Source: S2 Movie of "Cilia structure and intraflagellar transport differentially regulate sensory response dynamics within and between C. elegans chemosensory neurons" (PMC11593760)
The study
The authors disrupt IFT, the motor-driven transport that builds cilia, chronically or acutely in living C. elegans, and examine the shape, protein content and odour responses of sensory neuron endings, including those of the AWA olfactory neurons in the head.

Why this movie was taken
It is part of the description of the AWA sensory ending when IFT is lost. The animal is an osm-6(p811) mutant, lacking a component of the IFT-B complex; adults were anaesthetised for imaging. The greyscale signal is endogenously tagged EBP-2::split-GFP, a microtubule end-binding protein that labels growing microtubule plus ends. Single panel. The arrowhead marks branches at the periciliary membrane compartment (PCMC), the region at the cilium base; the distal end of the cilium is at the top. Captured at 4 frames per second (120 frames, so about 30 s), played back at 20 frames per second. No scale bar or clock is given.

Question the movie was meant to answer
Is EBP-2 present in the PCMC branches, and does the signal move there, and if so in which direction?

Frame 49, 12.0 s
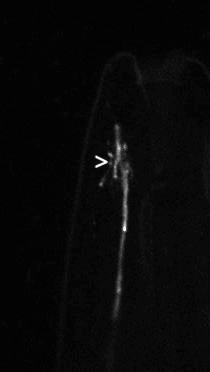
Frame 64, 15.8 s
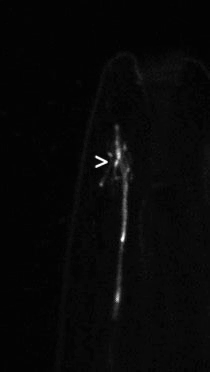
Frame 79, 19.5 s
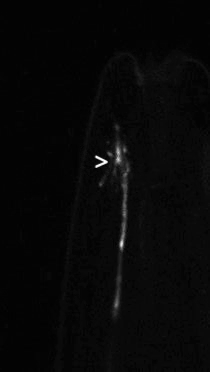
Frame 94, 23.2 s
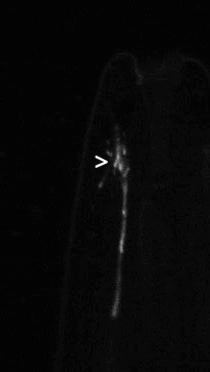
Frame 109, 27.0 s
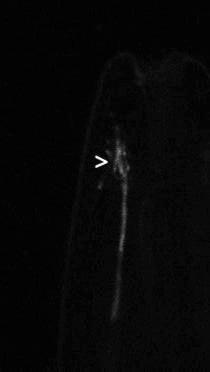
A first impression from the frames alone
EBP-2 repeatedly runs toward the cell body on the ciliary side of the branches. Seen: EBP-2 concentrates in the thick process and advances toward the branch roots in about three rounds (about 9-14.5, 15-22 and 24-30 s), the brightest at nearly the dendritic comet rate. Established: axonemal plus ends normally point distally, and dendritic plus ends near the ciliary base point toward the cell body. Inference: either this stretch is elongated PCMC and the real ciliary base lies nearer the nose, or a truncated, IFT-deficient cilium contains microtubules of reversed polarity. The background does not settle this, and the second possibility would be unexpected.

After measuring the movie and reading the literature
Microtubules below the cilium grow toward cell body
In one mutant worm's smell neuron, growing microtubule tips in the thick stretch above the side branches do move toward the cell body, but that stretch is most likely the end of the dendrite just below the stunted cilium, where this direction is normal.

The observation holds, in one neuron of one animal. In the thick process noseward of the branches, EBP-2 advances toward the cell body in 3 of 3 rounds named by the first reader: about 2.6-3.5, 2.4 and 1.5 px/s, beside 2 dendritic comets at 2.6 and 2.0. A direction index of +0.74 exceeds all 300 timing-scrambled surrogates; the dendrite positive control gives +0.94. Drift is at most 0.6 px.

The decisive test, a cilium-base marker imaged with EBP-2, cannot be run from these data, and there is no wild-type EBP-2 movie. What follows on location is inference.

The reader offered two explanations: elongated PCMC with the true base nearer the nose, or a stunted cilium with reversed microtubules. I favour the first. Brightening reveals a thinner, faint, bent process beyond the thick tip. It has the look of the ciliary stub in the paper's Fig 2A osm-6 neuron, where the base arrowhead sits between the stub and a straight process, with most branches lower. In Fig 4E the cilium-restricted kinase GRK-2 fills only the stub above the base. The movie's own arrowhead marks branches, not the base. These are single example images; in Fig 4E branches begin soon after the base, so the long straight stretch varies.

The thin process carried one clear noseward run (5.5-9 s, 2.5 px/s), as expected of an axoneme. Its strongest 5-s noseward score exceeded 30 of 30 control paths, but the process as a whole shows no significant direction (p = 0.14 to 0.22). It is supporting evidence only.

Two results temper the picture. The top 16 px of the thick process has no net direction (+0.15, p = 0.23); an early noseward signal seen with a weaker null did not survive a better one. And although signal enters both the left branch and the dendrite, whether one comet splits or several overlap is unresolved.

In C. elegans ciliated neurons, microtubules are known to run from an acentriolar centrosome at the ciliary base toward the cell body, and the centrosomal material persists when ciliogenesis is blocked. Cellward comets just below the base are thus expected. The source paper reports EBP-2 in the branches as plus-end out; I found no statement about the thick process, and S5B was not available to view. Verdict: real motion, probably ordinary dendritic polarity; reversed ciliary polarity is unlikely but untested.

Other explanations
1) Truncated cilium with reversed microtubules, about 4%. For: the movie's arrowhead marks branches, not the base, so the stretch lies on the side the legend calls distal. Against: Fig 2A and 4E layout; a thinner stub beyond; its only clear run is noseward. Not excluded without a marker.
2) An organising centre displaced or spread below the ciliary base in the IFT mutant, about 10%. For: no net direction in y 126-142 and tracks that become clear only below it. Against: same result expected from a bright, slow-changing, partly saturated tip; no second focus shown.
3) EBP-2 moved as cargo or on membrane, not plus-end growth, about 4%. Speeds resemble dendritic comets; the movie cannot separate them.
4) Artefact (drift, bleaching, focus), under 2%. Against: drift at most 0.6 px and surrogate tests with a working positive control.

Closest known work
PMC8190072 (opened), a commentary on Garbrecht 2021 and Magescas 2021, is nearest: in C. elegans ciliated sensory neurons an acentriolar centrosome at the ciliary base is the organising centre and microtubules run from the dendrite tip toward the cell body; the pericentriolar material persists when ciliogenesis is blocked (daf-19). Same: cellward direction next to the ciliary base. Differs: not AWA in osm-6, no ectopic branches. The primary paper PMC8277230 was unavailable.
PMC7375809 (opened): EBP-2 comets diverge from a centre near the tip of developing PVD dendrites; non-ciliated; cites Harterink 2018 for nucleation at the cilium base.
PMC5399302 (opened): more plus-end-out growth at motor-neuron dendrite tips in dynein mutants; different cell and cause.
PMC9714909: search result only.
Left as new: only that the known direction is seen in one osm-6 AWA neuron with branches.

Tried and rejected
Frame-shuffle null: too narrow because it destroys slow changes; replaced by timing-scrambled surrogates. This removed the claim of significant early noseward motion at y 126-142.
Maximum-ridge test: the thick-process control scored high both ways (2.88 noseward, 3.11 cellward), so it does not tell direction and was dropped.
Slope scan: weak in faint regions.
A 4.1 px/s track came from an imposed slope; the unforced tracker gave 2.6, and it stalled partway along that path.
Noseward event in the stub at 0-2.5 s (r = -0.73): too weak to count.
Claim that the same comet enters both branch and dendrite: narrowed, because the two sampling paths overlap above the fork and the montage does not resolve it.

